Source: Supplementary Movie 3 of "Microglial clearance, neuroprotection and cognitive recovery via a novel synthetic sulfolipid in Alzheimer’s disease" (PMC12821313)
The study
The authors test how SULF A, a small molecule they previously reported to bind the receptor TREM2, affects primary mouse microglia in culture, and also test it in the Tg2576 mouse model of Alzheimer's disease.

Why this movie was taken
It is a treated example from the live imaging of neurons and microglia grown together; Movies 1-2 are the untreated controls. Primary cortical neurons from wild-type newborn mice were co-cultured with purified microglia from newborn C57BL/6 mice (1 neuron to 2 microglia, on day 11 in vitro) and treated with 10 µg/mL SULF A. Single grey panel of transmitted light, apparently phase contrast; no fluorescent marker is described for this movie. Images were taken every 20 min for 24 h on a Zeiss Observer Z1; the file has 71 frames. No clock or scale bar is visible in the frames supplied. The paper does not label individual cells in this movie.

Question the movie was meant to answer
How do microglia and neurons in co-culture move and change shape over a day in the presence of SULF A?

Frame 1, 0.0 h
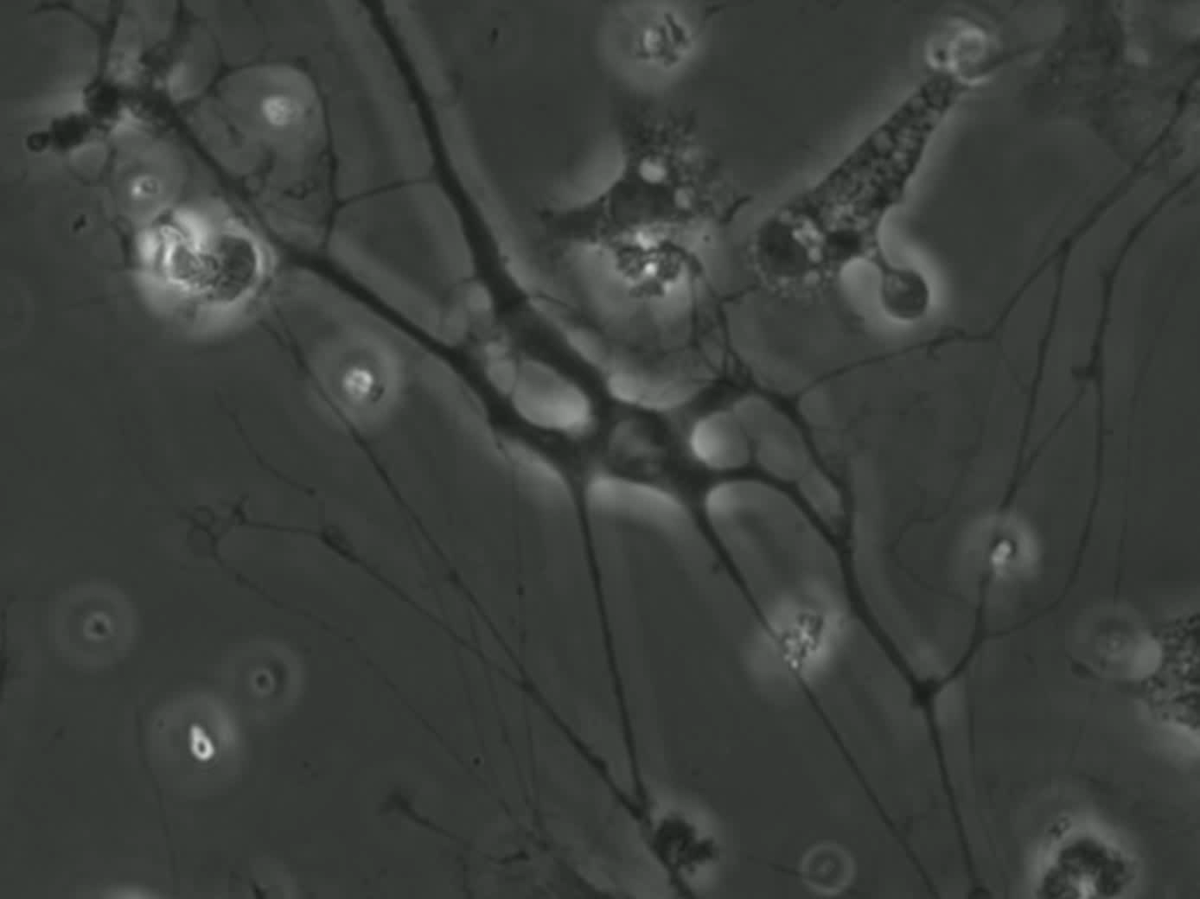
This culture pairs post-mitotic cortical neurons, held in place by a branched network of adherent neurites, with microglia, the brain's motile phagocytes. Microglia crawl by actin-driven protrusion, probe neurites and cell bodies, and engulf debris. TREM2, a microglial receptor for lipids and lipoproteins that signals through DAP12 and Syk, is known from other work to support their survival, phagocytosis and lipid handling. SULF A was previously reported to bind TREM2 and act through SYK in human dendritic cells [PMC9207826], so the experiment asks how microglia move, change shape and treat neurons over a day with the compound present; one treated field cannot by itself isolate the drug's effect.

At the start the neuronal network is intact: a central cell body with one clear, round nucleus sends out thick, tapering, smooth processes that branch into fine neurites, some lightly beaded. I see no second nucleus, so this is probably one neuron, although a neighbouring body could be hidden among the thick processes. The granular, vacuole-filled cells beside it are probably microglia. One is elongated, with a stalked bulb on its side, and another spreads next to the neuron; their vacuoles suggest active endocytosis or stored engulfed material, though phase contrast cannot reveal the contents. Rounded, refractile bodies and clumped fragments, probably dying cells and debris, lie nearby and along neurites, so phagocytic targets are already available. Motility cannot be judged from one frame.

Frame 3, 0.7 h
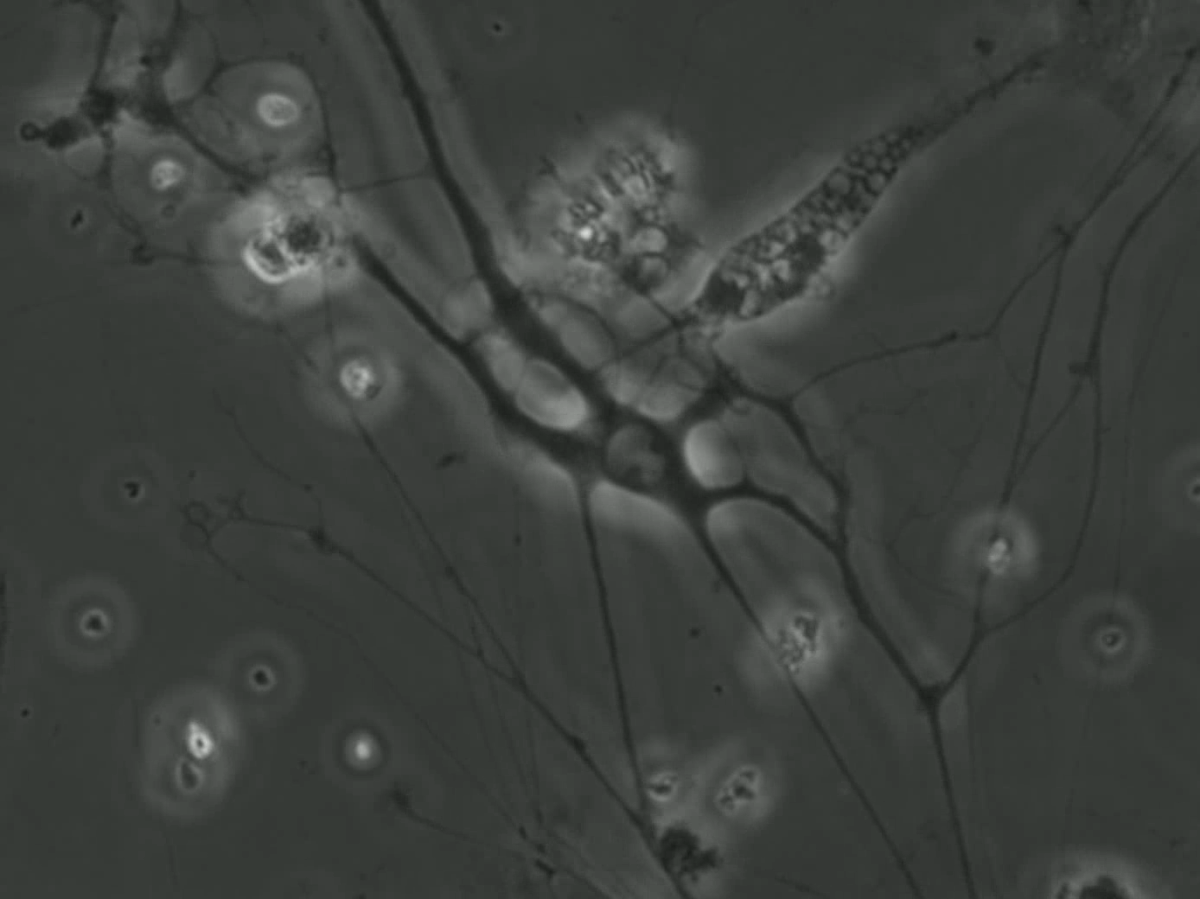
The microglia are patrolling quickly over a mostly fixed neuronal network. The elongated vacuolated cell has crawled to the neuronal cluster, reaching its edge within the first 20 min and losing its side bulb. It now extends a thin process across the fine neurites while a long, tapered tail stays attached behind. This polarity fits actin-driven protrusion at the front with slower rear release. Its neighbour has pulled in its spread edges and become a refractile, ruffled mass, probably by partly detaching and contracting; death is not excluded.

The large refractile body beside the left-hand neurite has moved onto it, so my earlier reading of the rounded bodies as dying cells needs revising here: this is probably a rounded microglial cell carrying cargo. A fine neurite beneath it has shifted too, suggesting adhesion and pulling. The thick neurite looks interrupted there, but the cell and its phase halo could hide an intact shaft. The granular cell at the field's edge has moved out of view.

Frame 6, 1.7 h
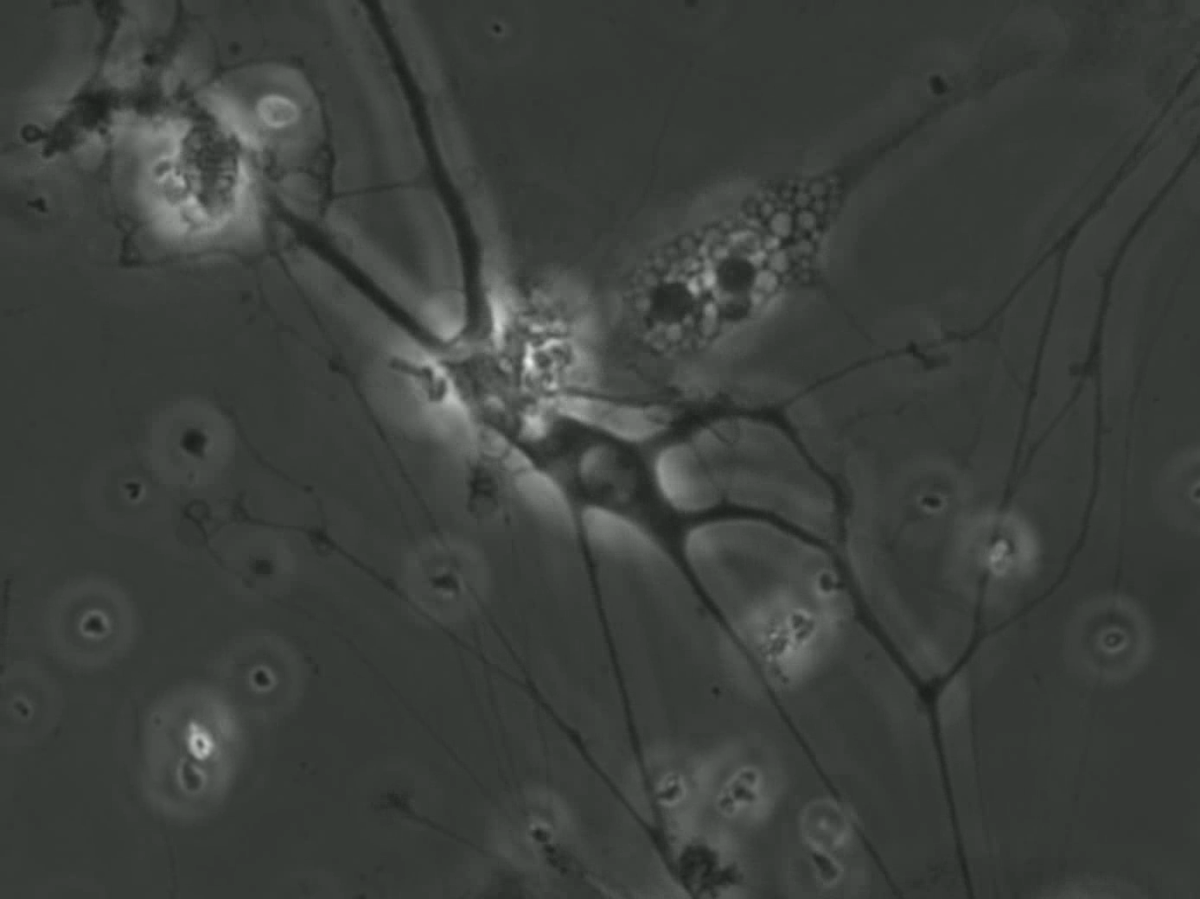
The ruffled microglial cell has moved onto the neurons and is now deforming them, so my suggestion that it might be dying looks wrong. By 1.0 h it had reached the paired thick processes and a dark extension, probably its own, lay in the gap between them; by 1.7 h its body straddles both. The gaps have closed and the two processes bend to meet beneath it. This fits adhesion plus actomyosin pulling, though the cell hides whether the shafts are severed or engulfed. The nearby neuronal body still looks smooth and intact.

The vacuolated microglia reversed early, withdrawing from the cluster, then broadened and flattened. Two dark round bodies stand out among its vacuoles, either nuclei or dense phagosomes.

The left-hand microglia crawled outward to a neurite branch point and spread there. The thick neurite it uncovered is continuous, so the earlier interruption was probably just concealment. A small rounded body there is now covered; uptake is possible but unproven.

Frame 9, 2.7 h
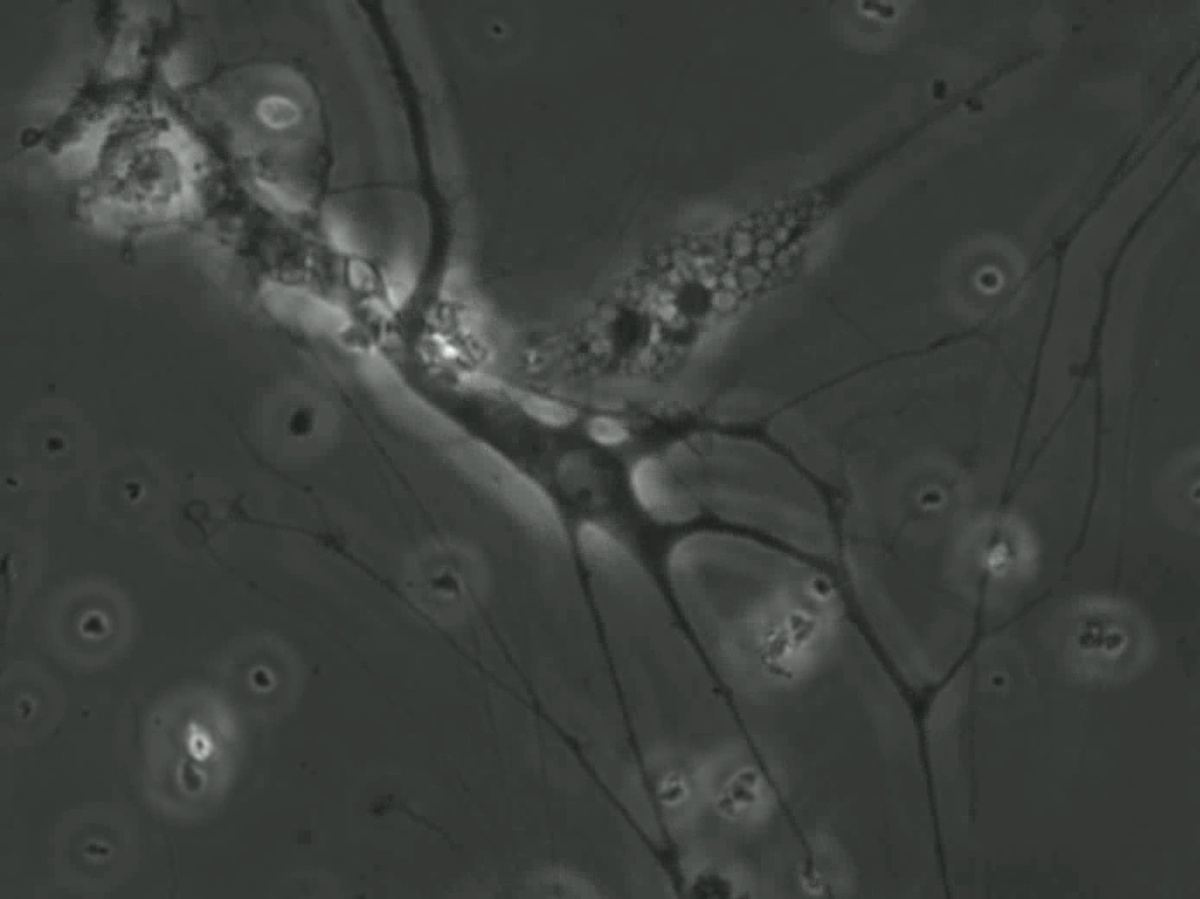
The microglia are redistributing along the neurons and adding tension to them, while the neuron beneath stays continuous. The ruffled cell probed outward at 2.1 h, then along the neuronal body at 2.4 h. By 2.7 h it had vacated much of the junction, exposing a smooth shaft from the body to the upright process, so severing or engulfment there now looks unlikely.

Within that last 20 min, granular microglial material covered the thick left-hand neurite. The left-hand microglia had already begun probing down it, so either cell or both may contribute, and their border cannot be resolved. The junction shifted toward that microglia, bending the upright process and drawing out the neuronal body, consistent with adhesion and actomyosin traction, although neurite contraction could add to it. A lower neurite also swung inward, perhaps after losing distal anchorage.

The vacuolated microglia lengthened again toward the cluster. Its dark round bodies moved forward with the cytoplasm, which still fits either nuclei or phagosomes.

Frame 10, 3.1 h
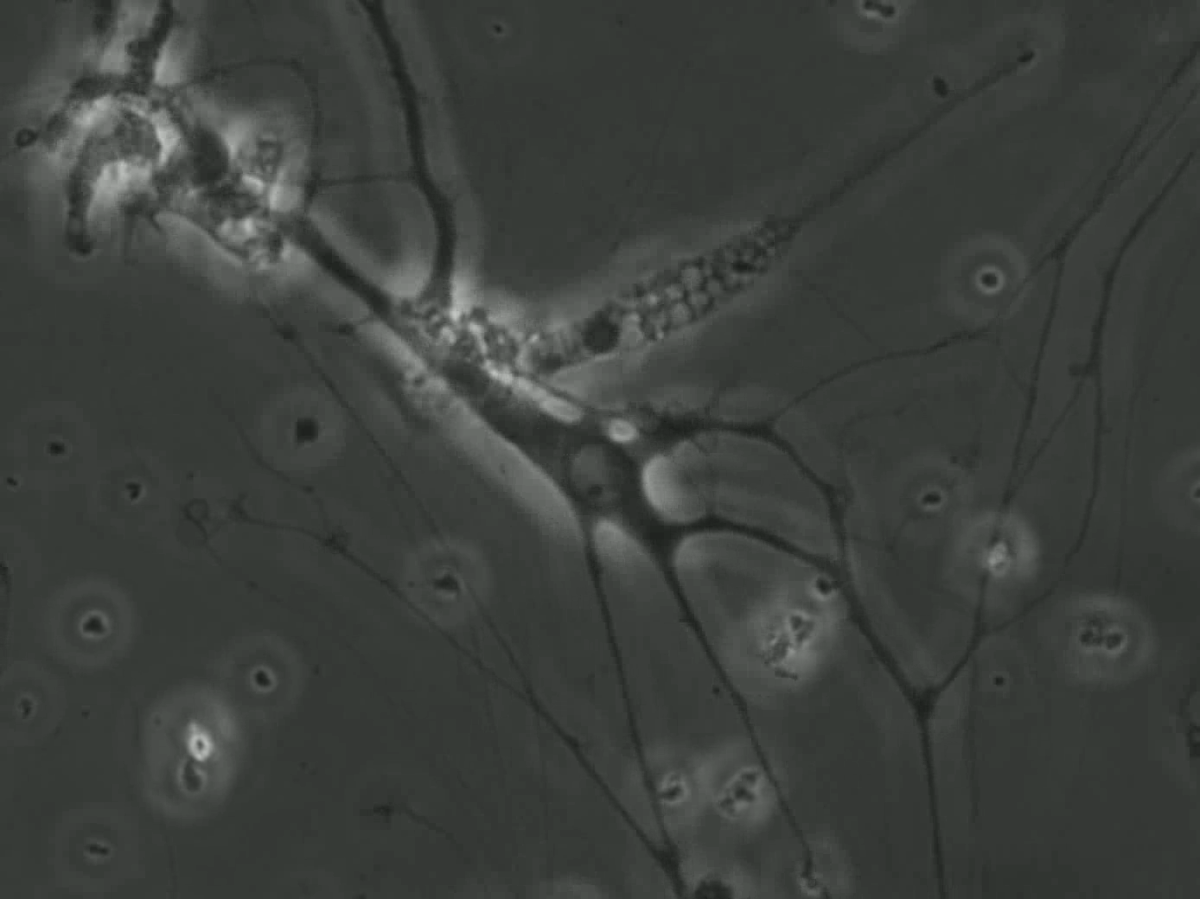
The microglia have let go of the thick left-hand neurite and regrouped at its two ends, and the neuron has sprung partly back. The granular material that covered the shaft 20 min ago has separated into the left-hand cell and a smaller mass at the junction. The shaft between them is smooth and continuous, so this coverage was reversible contact, not removal. As it cleared, the neuronal body recovered about a third of its last 20-min shift and the fine lower neurite swung outward, so elastic recoil after reduced traction is likely, which weakens my idea that this neurite had lost its anchorage.

The left-hand microglia lost its broad, thin sheet and now sends out a thick, blunt process on its far side, probably through rapid actin remodelling. On its near side, granular material has advanced into a loop of fine neurites, and the refractile oval body that sat there unmoved until 2.7 h is no longer visible. Capture is plausible, since this body was attached rather than drifting, but it could also be covered or dislodged.

The vacuolated microglia narrowed as its front reached the granular junction cell, while its tail remained stretched behind. Contact is likely, but fusion or transfer of contents cannot be inferred. Only one of its dark round bodies is now distinct.

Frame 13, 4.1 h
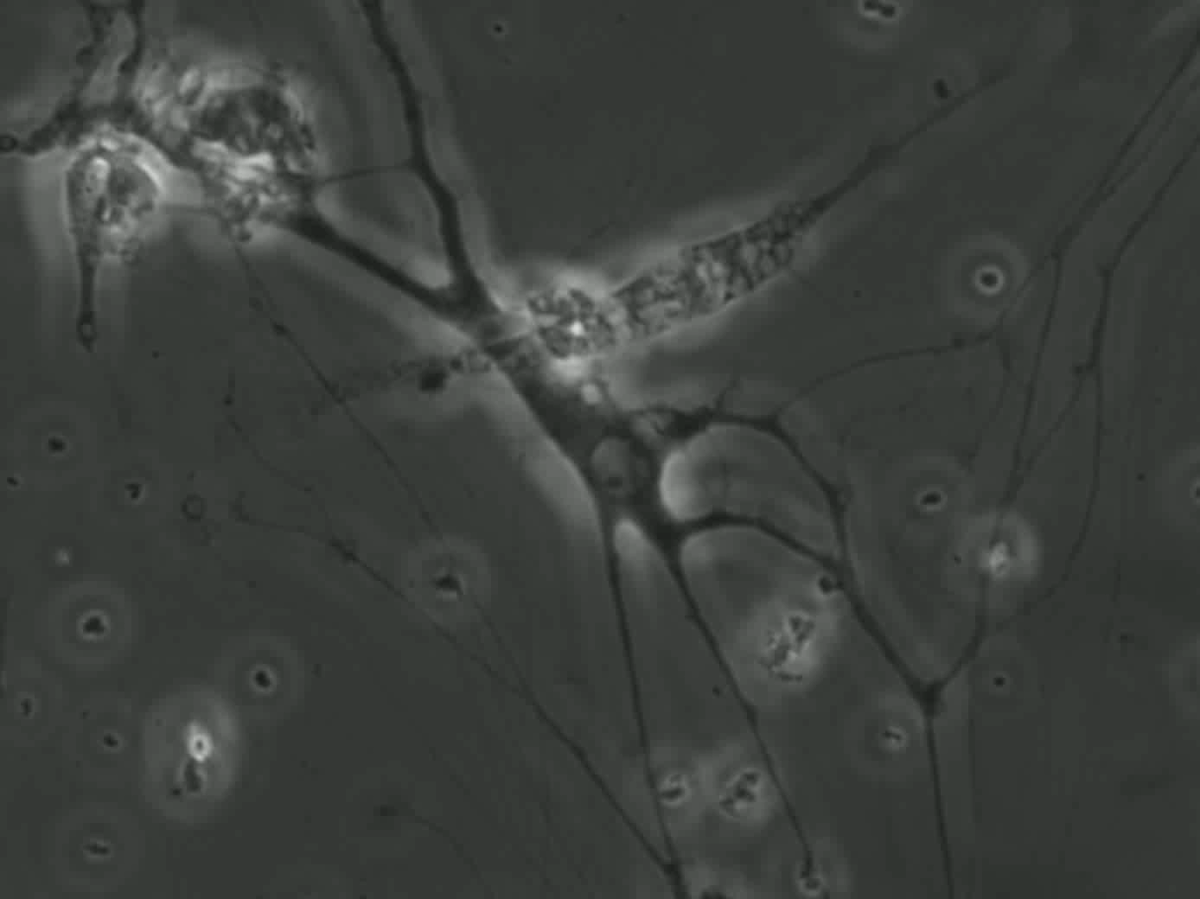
The microglia at the junction first let go of the neuron, then probed across it, while the neuron itself held together. The granular junction cell drew back to one side and compacted by 3.8 h, exposing a smooth, continuous fork between the two thick processes. By 4.1 h a thin, vacuole-bearing process crossed the shaft onto the far side, reaching the fine neurites. It lines up with both the granular and vacuolated cells, whose border is again unclear, so its owner is uncertain. It carries a dark body; a loose dark particle drifting nearby until 3.8 h has gone from its last position, so capture is possible but unproven.

The fork and neuronal body shifted further toward the vacuolated microglia, straightening the left-hand neurite, through continued recoil, traction from that side, or both.

The left-hand microglia now looks like two rounded masses joined by a thin bridge, one extending a slender process outward, so my earlier "one cell" was probably at least two.

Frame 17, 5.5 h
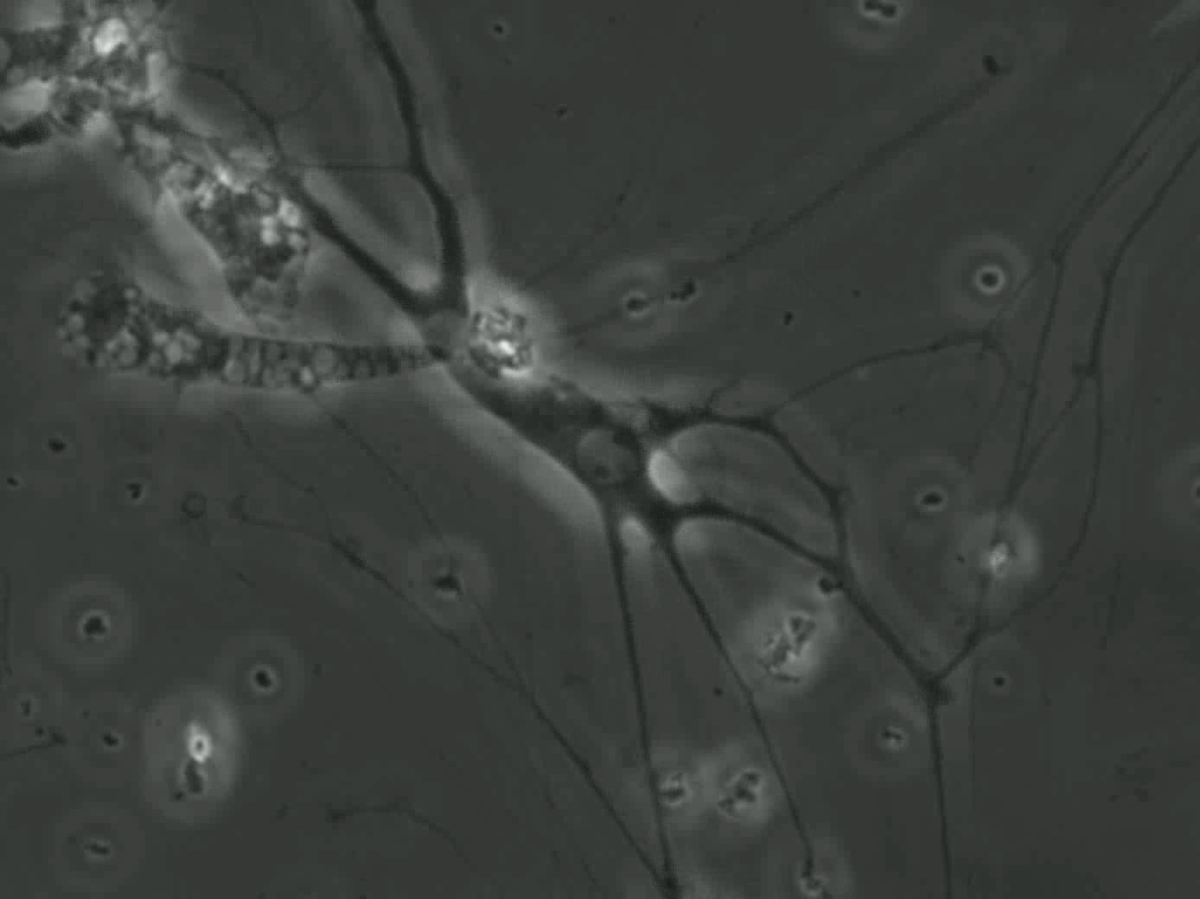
The vacuolated microglia has crossed the neuron at the fork, which settles who owned the thin process: this cell, separate from the granular cell still compact at the crossing. The process widened as vacuoles and dark bodies passed across the shaft in sequence. One dark body squeezed through by 4.5 h and later lay near the front. That suits a nucleus carried through a narrow passage, probably by actomyosin contraction, though a dense phagosome remains possible. Most of the body cleared between 4.8 and 5.5 h, leaving its tapering rear at the fork. Behind, a long thin strand lies along the line of its former tail, with a dark beaded swelling where the last vacuolated cytoplasm had been, so this is probably the tail it abandoned rather than a neurite.

The shaft held, but at 5.5 h the fork had shifted toward the departing cell, consistent with traction from its new side. The suspected captured particle stayed visible at the cell's edge through 5.1 h, so uptake by 4.1 h is unlikely.

The left-hand microglia withdrew their outward process, regrouped, and one advanced beside the still-continuous neurite. They cleared the fine-neurite loop by 5.1 h, where the refractile oval body has not reappeared; this strengthens the case for capture, though it may have been dislodged.

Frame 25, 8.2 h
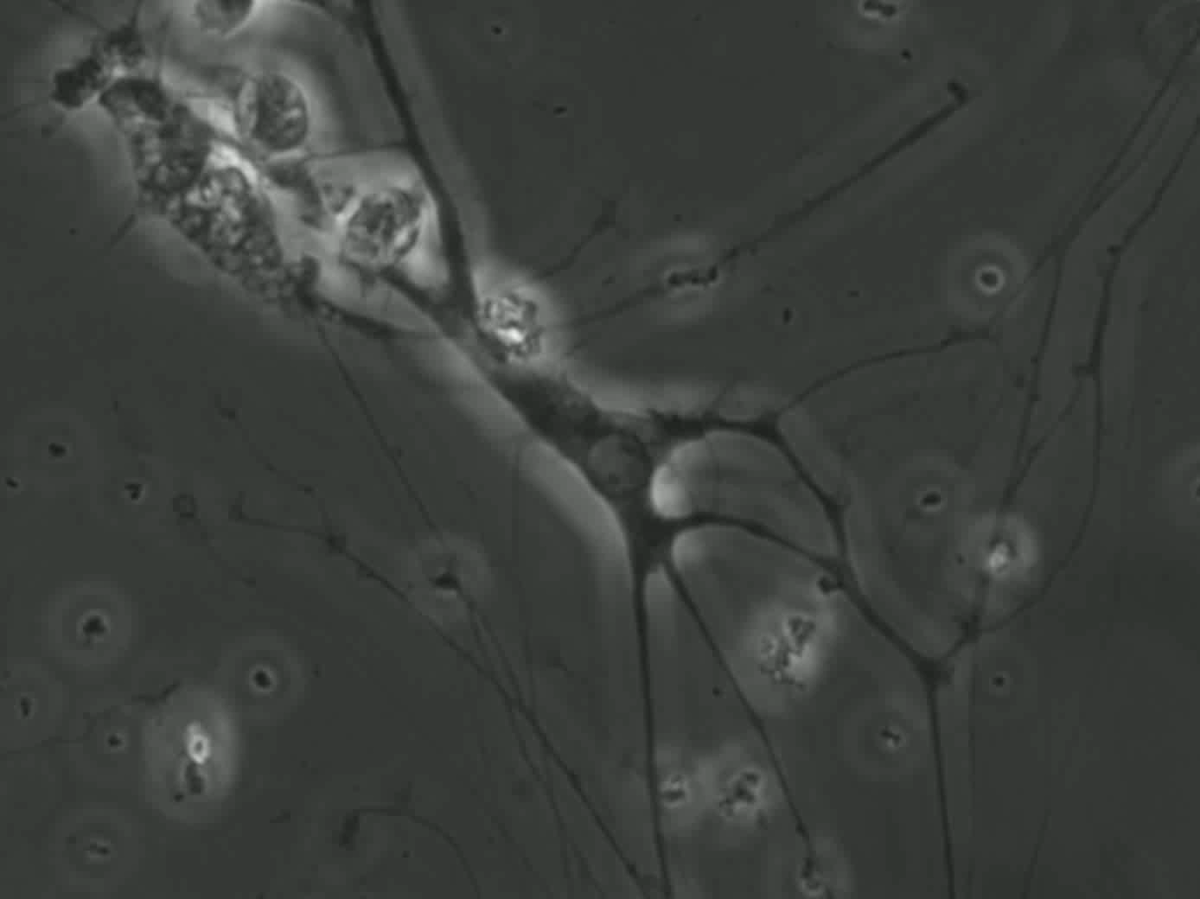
The vacuolated microglia has released the fork and joined the left-hand microglia, turning that neurite into a crowded contact site. Its tapered rear retracted to a dark knob by 5.8 h, leaving a thin strand to the fork, probably a retraction fibre. By 8.2 h its body lies alongside the neurite.

The left-hand microglia rounded up, and where one large rounded body lay at 6.5 h, two were distinct by 7.2 h. Division is possible, but I see no clear mitotic figure, and two overlapping cells could have separated. By 8.2 h they are well apart, one within a thin sheet spread between the neurites, probably its lamella.

As these cells pressed in, the visible neurite bent and the upright process straightened, consistent with traction; the cells hide the rest of the shaft. Beyond the fork, the abandoned tail slowly shortened from its dark outer tip while staying anchored beside the granular cell, as expected if cut-off cytoplasm loses adhesion.

The neuron is changing shape too. Its two lower processes, still separate where they left the body at 5.5 h, share a base by about 7.5-8.2 h. Adhesion along their shafts, or cytoplasm filling the angle between them, would do this; no microglia touches them there.

